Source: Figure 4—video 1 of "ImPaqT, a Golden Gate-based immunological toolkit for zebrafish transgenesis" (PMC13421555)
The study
The authors build a modular cloning kit for making Tol2 transgenes in zebrafish, with promoters, genetic tools and fluorescent proteins chosen for immunology, and test assembled constructs in living larvae.

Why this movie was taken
It tests a Cre construct made with the kit. Eggs of the reporter line Tg(-3.5ubb:LOXP-EGFP-LOXP-mCherry) were injected at the single-cell stage with Tg(irg1:icre-p2A mTurquoise2). The irg1 promoter is described as macrophage-specific and infection-inducible; it drives Cre together with the cyan protein mTurquoise2 (CFP channel). The reporter is designed to make EGFP, and to make mCherry if Cre removes the floxed EGFP. Larvae received PTU to reduce pigment and LPS to stimulate irg1. Single-panel view of part of a larva. Cyan should be mTurquoise2; yellow/orange is probably mCherry, but the colour key is not stated. EGFP does not appear to be a separate displayed channel. Imaging lasted 48 h; frame interval and exact start after LPS are not given, and no clock is printed. Scale bar 100 µm.

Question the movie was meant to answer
Do the CFP and mCherry signals change over time after LPS, and if so, where and when?

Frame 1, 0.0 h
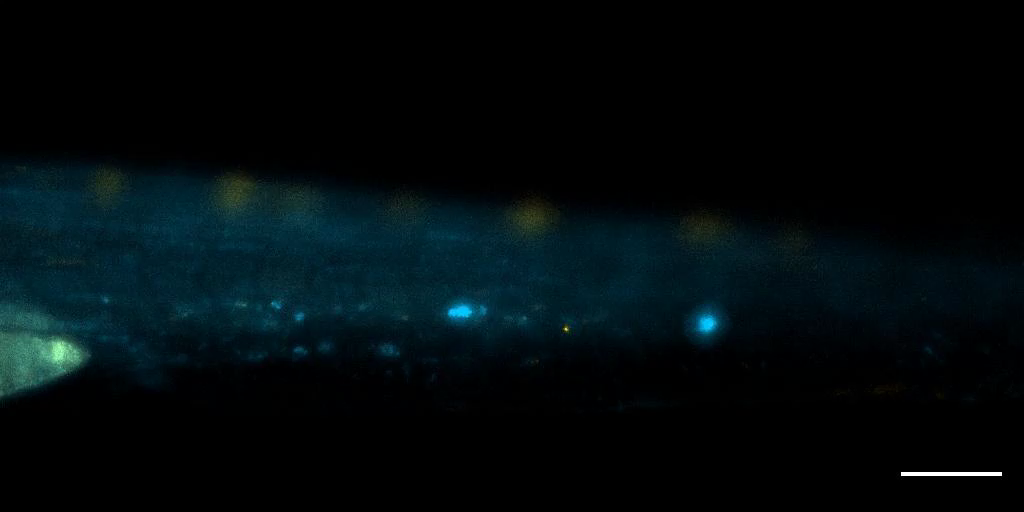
The tail of a living zebrafish larva is being tested for whether inflammatory activation of macrophages can be converted into a permanent genetic mark. Bacterial LPS normally drives macrophages to induce irg1 (acod1), whose enzyme makes itaconate in mitochondria. Here the irg1 promoter instead drives Cre and mTurquoise2 from one transcript, so mTurquoise2 reports current promoter activity. Cre should excise floxed EGFP and let the ubiquitin promoter make mCherry, which should appear later and persist even if irg1 shuts off. Because eggs were injected, the transgene is probably mosaic, so only some macrophages can respond.

At this point a few cells seem to have the promoter on: two compact, strongly mTurquoise2-positive cells lie in the ventral tail behind the yolk extension, with dimmer puncta nearby. That position fits the caudal haematopoietic tissue, a known macrophage niche, though identity is inferred. LPS may already have acted, or the promoter may have basal activity, as an earlier Tol2 irg1 reporter did (PMC12886890).

Neither bright cell shows clear signal in the presumed mCherry channel. The only sharp body in that channel is a small speck lying between them, without mTurquoise2, so recombination is not evident. The yolk extension glows in both channels and diffuse patches line the dorsal margin. The LPS-treated control larva without Cre shows the same, plus several fixed ventral bodies in the mCherry channel, so none of these needs recombination. Autofluorescence, probably including pigment cells that PTU does not clear, is the simplest source.

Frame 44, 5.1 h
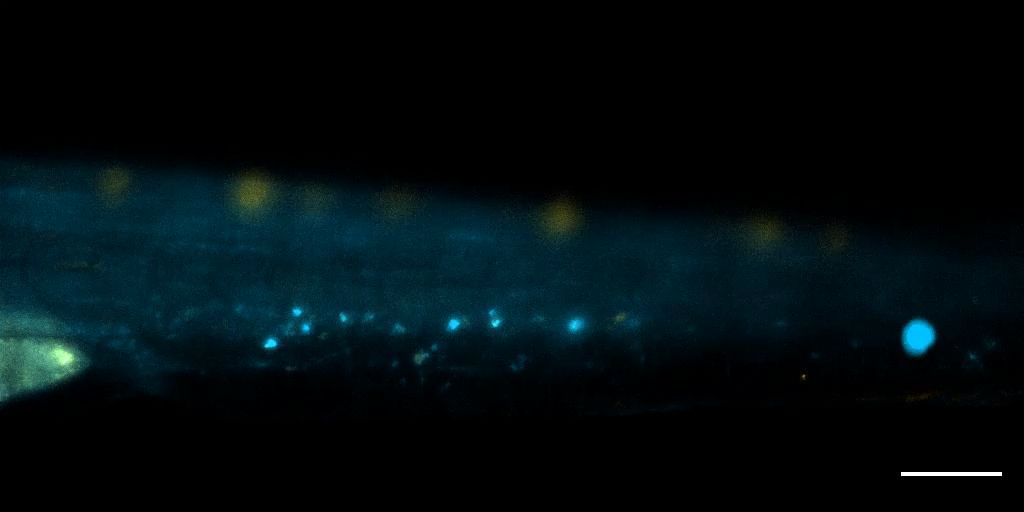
The irg1 reporter response spreads through the caudal haematopoietic region while one strongly positive cell migrates like a macrophage. Bright mTurquoise2-positive bodies in view rise from about three to about ten by 4.5–5 h, while the LPS-treated control without the Cre construct has none. More macrophages are probably switching on irg1, but some may be bringing ready-made reporter into view: bright cells appear and vanish within half an hour, probably by moving through the imaging depth, and most cannot be followed.

The brighter posterior cell travels stop-and-go toward the tail tip, covering about 210 µm in 5 h. The dorsal patch above it is carried only about 65 µm, so lengthening or straightening of the tail explains about a third of its movement. As its dim halo disappears, the cell becomes rounder and its bright core expands. Reporter protein may be accumulating, or the cell may be retracting spread protrusions or moving into focus.

The migrating cell still shows no clear mCherry. From about 1.5 h, however, a few small, pale bodies in the haematopoietic region carry weak signal in both channels, which the control does not show at this stage. They could be early recombined macrophages or phagocytes holding autofluorescent cargo. The lone mCherry-channel speck moves little more than the tissue does, so it is probably not a crawling cell.

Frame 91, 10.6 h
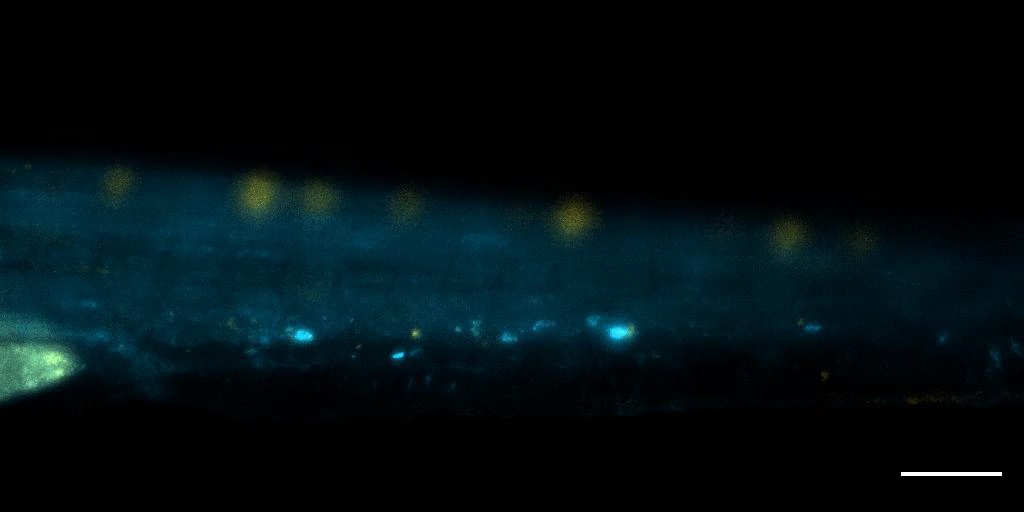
The most strongly mTurquoise2-positive cell is lost, and it may have died. The rounded cell near the tail tip is present at 5.6 h and gone by 6.1 h, leaving only a small bright body in its place. That body then drifts no faster than the nearby dorsal patches, so it is carried by the tissue rather than crawling. Rounding followed by collapse to an immobile remnant fits lysis or apoptosis, so the earlier rounding may have been a sign of death rather than reporter build-up. A second mTurquoise2-positive cell comes against the remnant at 8.6–9.1 h, and the remnant has nearly faded by 9.6 h, as it would if a macrophage were clearing a corpse. Uptake itself cannot be seen, and the original cell could instead have left the imaged depth, since neither blebbing nor rupture is visible.

In the caudal haematopoietic region, the row of small mTurquoise2-positive bodies gives way to fewer, larger ones: bright bodies in view fall from about ten at 5 h to about four at 10.6 h. Macrophages may be moving, or engulfing fluorescent debris, but individual identities are uncertain. The brightest now touches a speck in the presumed mCherry channel that was present before contact, so this overlap is not good evidence of recombination in that cell. That speck is the one already seen at the start, carried along with the tissue.

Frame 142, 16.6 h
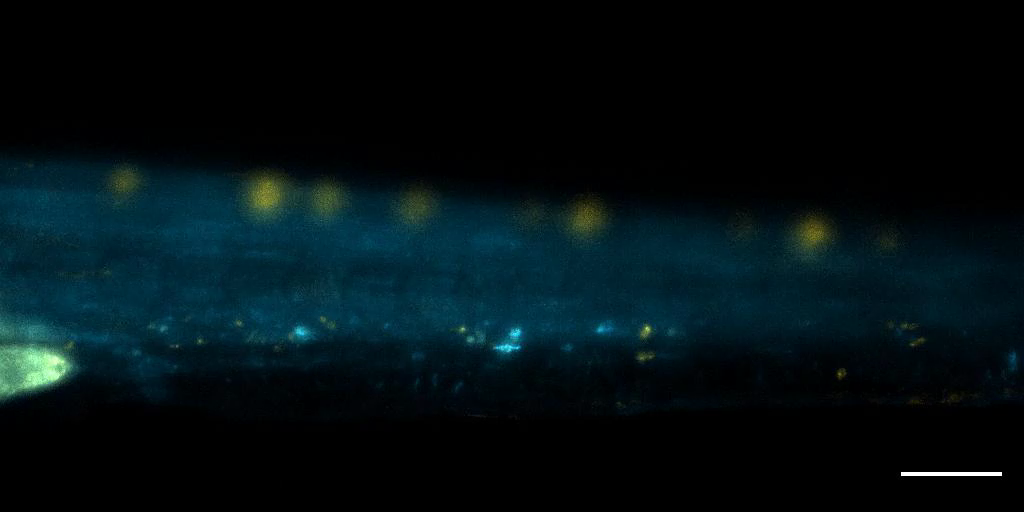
Activated macrophages in the caudal haematopoietic region seem to alternate crawling with long pauses, while presumed mCherry begins to accumulate in small bodies around them. The brightest mTurquoise2-positive cell moves about 50 µm toward the yolk extension within half an hour, leaving the mCherry speck behind and confirming that their contact was incidental. It then rounds and stays put until about 16 h. Half an hour later it is gone, and an elongated body lies beside its former neighbour, some 40 µm nearer the yolk extension. The same cell probably stretched and crawled there, since macrophages in this tissue average roughly 115 µm/h (PMC6413720), but identity is inferred.

More anteriorly, one bright cell is surrounded by dim extensions or fragments from about 13 h, yet a compact bright cell is again present there at 15.7–16.6 h, so reporter signal is sustained at that site. A smaller cell below it has left by 12 h.

Specks in the mCherry channel rise from about ten to about seventeen per image after 12 h, and several change place between images. The Cre-free control has a similar handful of fixed bodies but almost no mobile specks, so the moving ones probably depend on the construct. One dim mTurquoise2-positive body stays in place from about 11 h and gains clear mCherry-channel signal at 14–15 h, the order expected of Cre marking. A mobile speck had reached its side by 13.6 h, so arriving cargo remains an equally good explanation.

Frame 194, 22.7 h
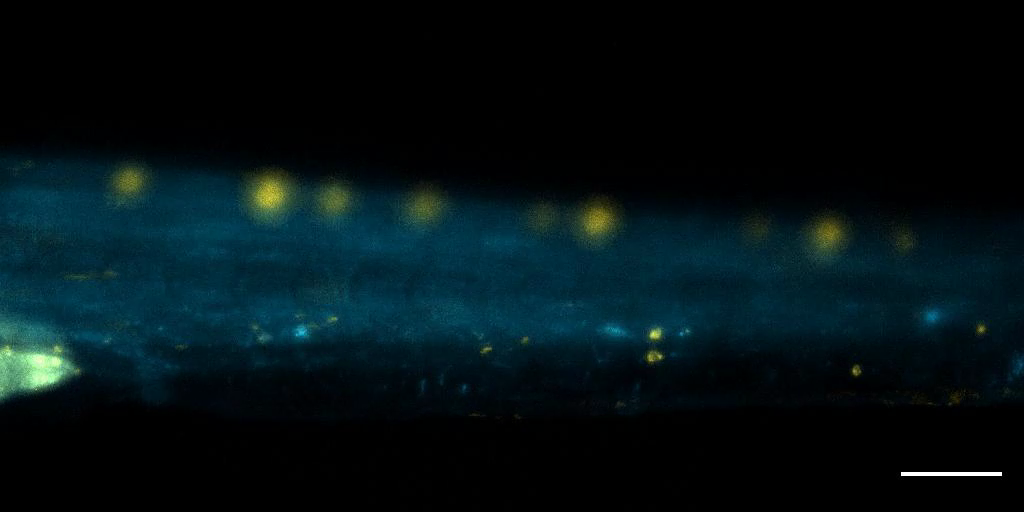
The irg1 reporter stays patchy in the caudal haematopoietic region, while fixed bodies in the presumed mCherry channel become more distinct and mobile ones become common. The elongated mTurquoise2-positive cell rounds beside its neighbour at 17.2 h and is gone by 17.7 h, when a bright rounded cell appears beside the persistent mCherry pair; that one is lost by 18.2 h. If these are the same cell, it covered about 150 µm in half an hour, or 5 µm/min, fast beside the roughly 2 µm/min average for macrophages in this tissue (PMC6413720), so they may be two cells. The former neighbour stays put for about 5 h, dims by 21.7 h and is then lost. Promoter shutdown or death could explain this, but another cell dims and reappears, so movement through the imaging depth is also possible.

The mCherry pair becomes rounder and its upper member, which can be traced back to the first image, transiently brightens. Both drift only with the tissue and lack clear mTurquoise2. Fixed, slowly brightening bodies like these also occur in the control larva without Cre, so they are more probably autofluorescent pigment cells than marked macrophages. Near the tail tip, another mCherry-channel body shifts back and forth from about 18 h, suggesting it is, or is carried by, a motile cell, and no such mobile body is clear in the control. A diffuse mTurquoise2-positive cell appears nearby at 22.2–22.7 h, without clear mCherry overlap.

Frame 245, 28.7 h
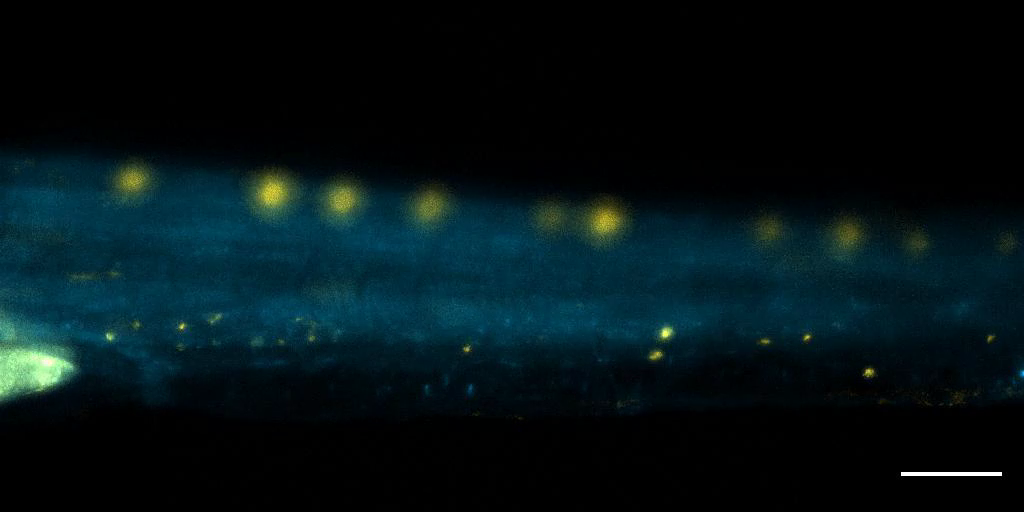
Bright mTurquoise2-positive cells disappear from the caudal haematopoietic region, while small bodies in the presumed mCherry channel persist and some crawl. The anterior cell and the elongated cell beside the mCherry pair both remain at 24.2 h but are gone by 24.7 h; the diffuse cell near the tail tip has already gone. Promoter shutdown alone should not clear stable mTurquoise2 within half an hour, so these cells probably crawled away, left the imaged depth or died. Tissue background, dorsal patches and dimmer neighbours are unchanged across that step, arguing against bleaching or a change of focus. No comparably bright cell replaces them by 28.7 h, consistent with a waning LPS response.

The upper mCherry body brightens, elongates, then becomes compact again without moving off, like the fixed bodies in the control larva without Cre. A different kind of carrier works between this pair and the tail tip: a compact mCherry-channel body travels about 120 µm toward the yolk extension from 25.2 to 27.8 h, against the tailward drift of the tissue, so it is probably inside a crawling cell. Anteriorly, mCherry-channel specks regroup between images around pale bodies, as vesicles inside motile macrophages might. Mobile specks of this brightness are almost absent from the control, which makes recombined macrophages more likely. Still, no bright mTurquoise2-positive cell is seen turning mCherry-positive, and cytosolic mCherry should fill a cell, so lysosomal mCherry or engulfed cargo remains possible.

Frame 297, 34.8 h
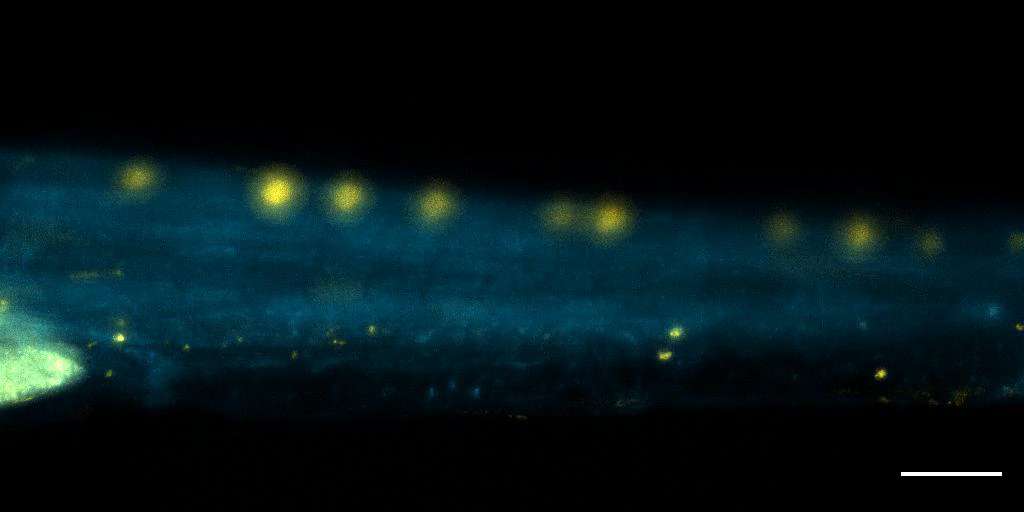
Strong irg1-reporter cells have not vanished from this larva. A compact, intensely mTurquoise2-positive cell appears near the tail tip at 33.3 h, is still there at 33.8 h, becomes dim and elongated at 34.3 h and lies about 40 µm farther tailward, dimmer still, at 34.8 h. The continuous track suggests a pre-loaded cell crawling tailward and out of the imaged depth, since promoter switching and protein turnover would be too slow. My earlier suggestion of a waning LPS response is therefore weakened, although this is the only cell so bright in the interval. It shows no clear mCherry.

Presumed mCherry bodies persist. The pair and the body nearer the tail tip now only drift with the tissue, and match fixed bodies in the control larva without Cre. Just behind the yolk extension, one anchored body becomes two-lobed at 31.8 h, is accompanied by a separate smaller body at 32.3 h, then compacts and ends brighter, so a second carrier probably docked and left. Compact mCherry-channel bodies also shuttle between the pair and the tail tip, moving tens of micrometres between images. Mobile macrophages carrying recombined mCherry or cargo could explain this traffic; the control shows almost none, so autofluorescence common to all larvae is an unlikely source. It still does not show a cell converting from mTurquoise2 to mCherry.

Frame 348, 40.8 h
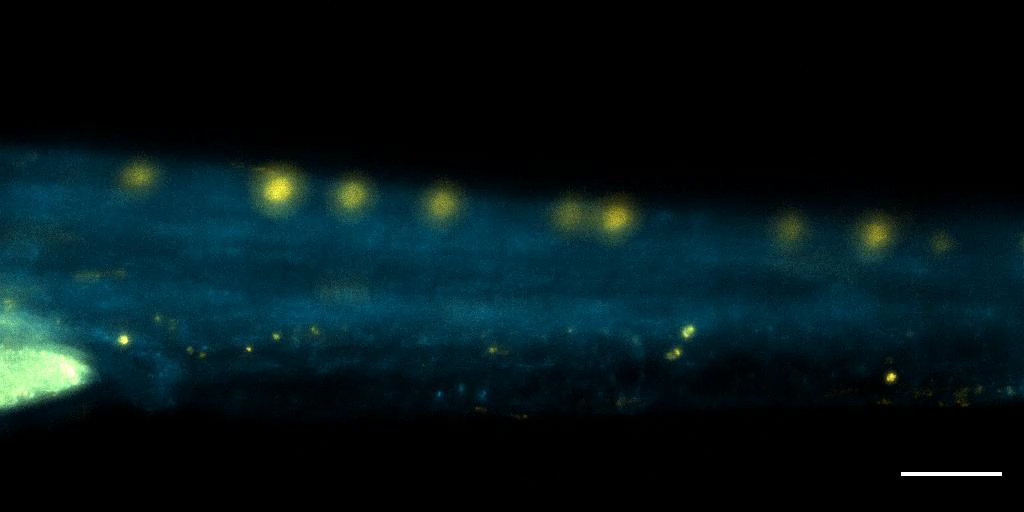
The irg1 reporter now appears only as brief or weak signals, while the long-lived bodies in the presumed mCherry channel neither spread nor fill cells. One compact mTurquoise2-positive body, with some mCherry-channel signal, shows near the tail tip at 35.9 h and is gone half an hour later, as a motile macrophage crossing the imaging depth might. A weaker one can be followed: it crawls about 55 µm tailward toward the mCherry pair between 37.9 and 40.4 h, carries signal in both channels, is brightest at 39.4–39.9 h, then fades. It is brighter in mTurquoise2 than any dual-signal body in the control larva without Cre, so it may be a macrophage holding both reporter and recombined mCherry, though the signals are weak and its earlier history is unknown. Three tiny mTurquoise2-channel bodies at the ventral margin stay in formation and drift only with the tissue, so they are probably sessile cells or autofluorescence.

Behind the yolk extension, the anchored mCherry body becomes slightly lobed around 38.4–39.4 h, then compacts again, as at 31.8 h, while a dim mCherry-channel companion lingers within about 30 µm. This favours a visiting carrier, but movement of the cell's own contents would look similar. Smaller specks regroup between images along the caudal haematopoietic region, consistent with vesicles in motile phagocytes. No bright mTurquoise2-positive cell is followed through a gain of mCherry, so Cre recombination remains unproven here.

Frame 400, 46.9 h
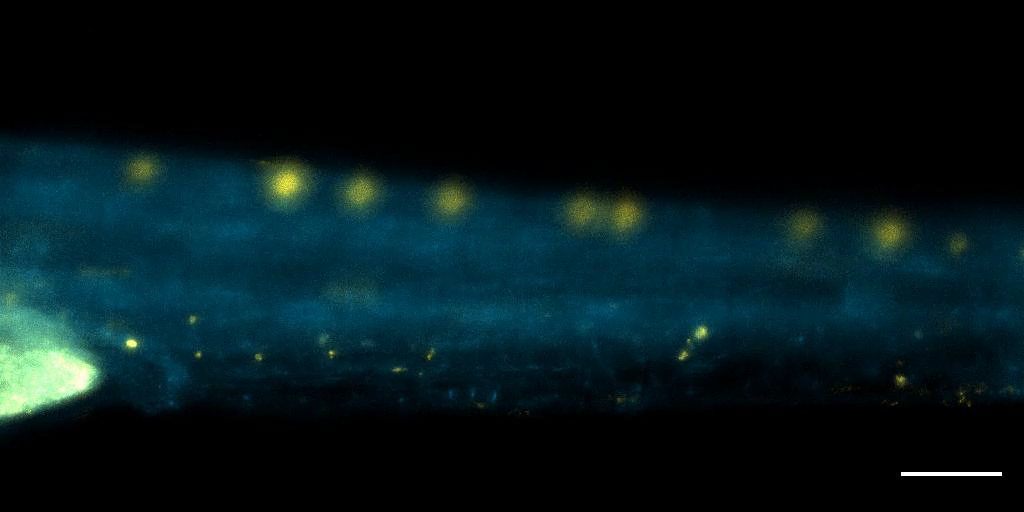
As the recording nears its end, no strong irg1-reporter cell is visible in this region, and the presumed mCherry has not spread to fill whole cells. A faint, diffuse body appears in the anterior caudal haematopoietic region at 46.0 h and remains at 46.9 h. It gives signal in both channels and is no brighter than diffuse bodies that appear late in the control larva without Cre, so it is not evidence of irg1 activity. An mCherry-channel speck lies beside it by the end, but the two are separate.

Behind the yolk extension, the anchored mCherry body stays compact and bright while the dim companion shifts around it, reaching its side at 42.9–43.4 h and moving off by 44.9 h. This favours a second carrier visiting over one cell dividing its contents. Similarly, a pale body with signal in both channels sits against the lower member of the pair from 43.4 to 44.4 h, then pale signal lies against the upper member at about 45–46 h, and a separate mCherry speck touches the lower member at 46.5 h; these are probably passing cells. The body near the tail tip dims from about 43 h to roughly half its earlier signal, perhaps by shifting depth or by losing or degrading its cargo. The moving carriers have almost no counterpart in the control, so mobile phagocytes bearing construct-dependent signal are plausible, but stable Cre marking remains unproven.

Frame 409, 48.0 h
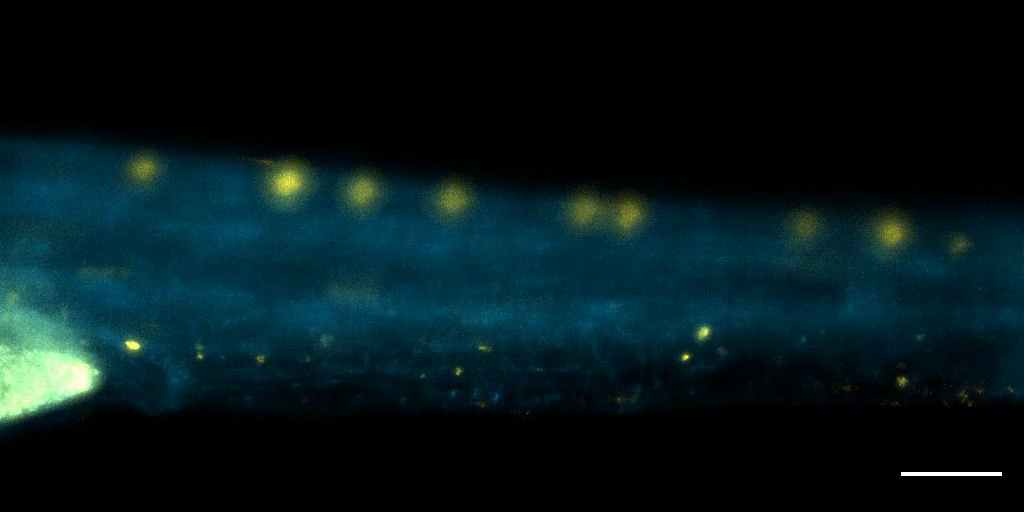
Small carriers in the caudal haematopoietic region keep crawling to the end, but none shows an irg1-to-mCherry conversion. Two mCherry-channel specks in mid-region shift tailward by nearly 60 µm in the last hour, staying roughly 30 µm apart. At about 1 µm/min, this pace is plausible for a slowly crawling macrophage and much faster than the tissue drifts. They change shape and brightness between images and could have swapped places, so they may be cargo in one stretched cell or two cells in file. Behind the yolk extension, another speck dims and seems to move about 30 µm toward its lower neighbour.

The faint dual-signal body stays in place while the mCherry-channel speck beside it weakens and probably moves toward the yolk extension, so that contact was again incidental. The anchored body elongates slightly but does not leave.

Over 48 h, then, strong irg1-reporter signal was early and intermittent, peaking near 4–5 h and nearly absent after 24 h, while mCherry-channel specks became common after about 12 h and lasted. The control larva without Cre has no bright mTurquoise2-positive cells and almost no mobile mCherry-channel specks, so both probably depend on the construct. It does have fixed, brightening bodies like the pair and the anchored one, so those are not evidence of Cre marking. Conversion of an individual macrophage remains unproven.

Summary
LPS should drive macrophages to switch on irg1. Here the irg1 promoter makes mTurquoise2, reporting recent activity, and Cre, which should swap floxed EGFP for lasting mCherry. At 0 h, two bright mTurquoise2-positive cells, presumably macrophages, occupied the ventral tail near the caudal haematopoietic tissue. Bright bodies rose to about ten by 4.5–5 h, fell to two to four by about 9–20 h, and were gone from 24.7 h except for brief visits at 33.3–33.8 and 35.9 h. One cell travelled about 210 µm tailward by 5 h, rounded, and was lost by 6.1 h, possibly through death. Abrupt losses within half an hour fit movement through depth or death better than promoter shutdown. Bodies in the presumed mCherry channel were rare at first, became numerous from about 12 h, and persisted to 48 h. They fall into two classes: fixed bodies that drift with the growing tissue, and mobile specks that crawl tens of micrometres between images. The LPS-treated larva without Cre has the fixed class but almost none of the mobile one, and no bright mTurquoise2 cells.

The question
Yes: both signals change, and the control supports part of each change as construct-dependent. mTurquoise2 is strongest in the caudal haematopoietic region and toward the tail tip, peaks at about 4–5 h, and is nearly absent after 24 h. Mobile mCherry-channel specks become common from about 12 h along the same region and toward the tail tip, and persist. This order is expected of Cre marking. One dim mTurquoise2-positive body gained mCherry-channel signal in place at 14–15 h, and a crawling body carried both signals at 37.9–40.4 h, but arriving cargo could explain the first, and no bright cell was followed from one state to the other. The most conspicuous mCherry-channel bodies (the pair, the anchored one, the one near the tail tip) are fixed, like bodies in the control, and should not be counted as marked macrophages. EGFP loss cannot be seen. There is one larva per condition, and without an unstimulated larva or pre-LPS baseline, dependence on LPS is unproven.

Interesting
1. A strongly reporting cell rounds and leaves an immobile remnant, which fades just after a second reporter cell comes against it (5–9.6 h). Activation, or Cre toxicity, may kill macrophages, which others then clear, so erasing cells meant to be marked and passing on their fluorescence. Low to moderate confidence; it may have left the imaged depth. Test with deeper z-stacks, a death dye, and a Cre-free irg1 reporter.

2. The construct-dependent mCherry signal is punctate and mobile, although cytosolic mCherry should fill a cell. Macrophages may hold it in lysosomes, through autophagy or by eating marked cells. High confidence that carriers move and are scarce in the control, low in the mechanism. Test with a macrophage membrane reporter, a lysosomal dye, and injection of Cre-dead irg1 construct.

3. The dorsal patches and yolk extension brighten over time in the control too, and its fixed ventral bodies are present from the start. Brightening there therefore does not need Cre; pigment or other autofluorescence with age is likely, with ubiquitous-reporter leak an alternative. Confident in the comparison, unsure of the source. Test with non-transgenic larvae and spectral imaging.

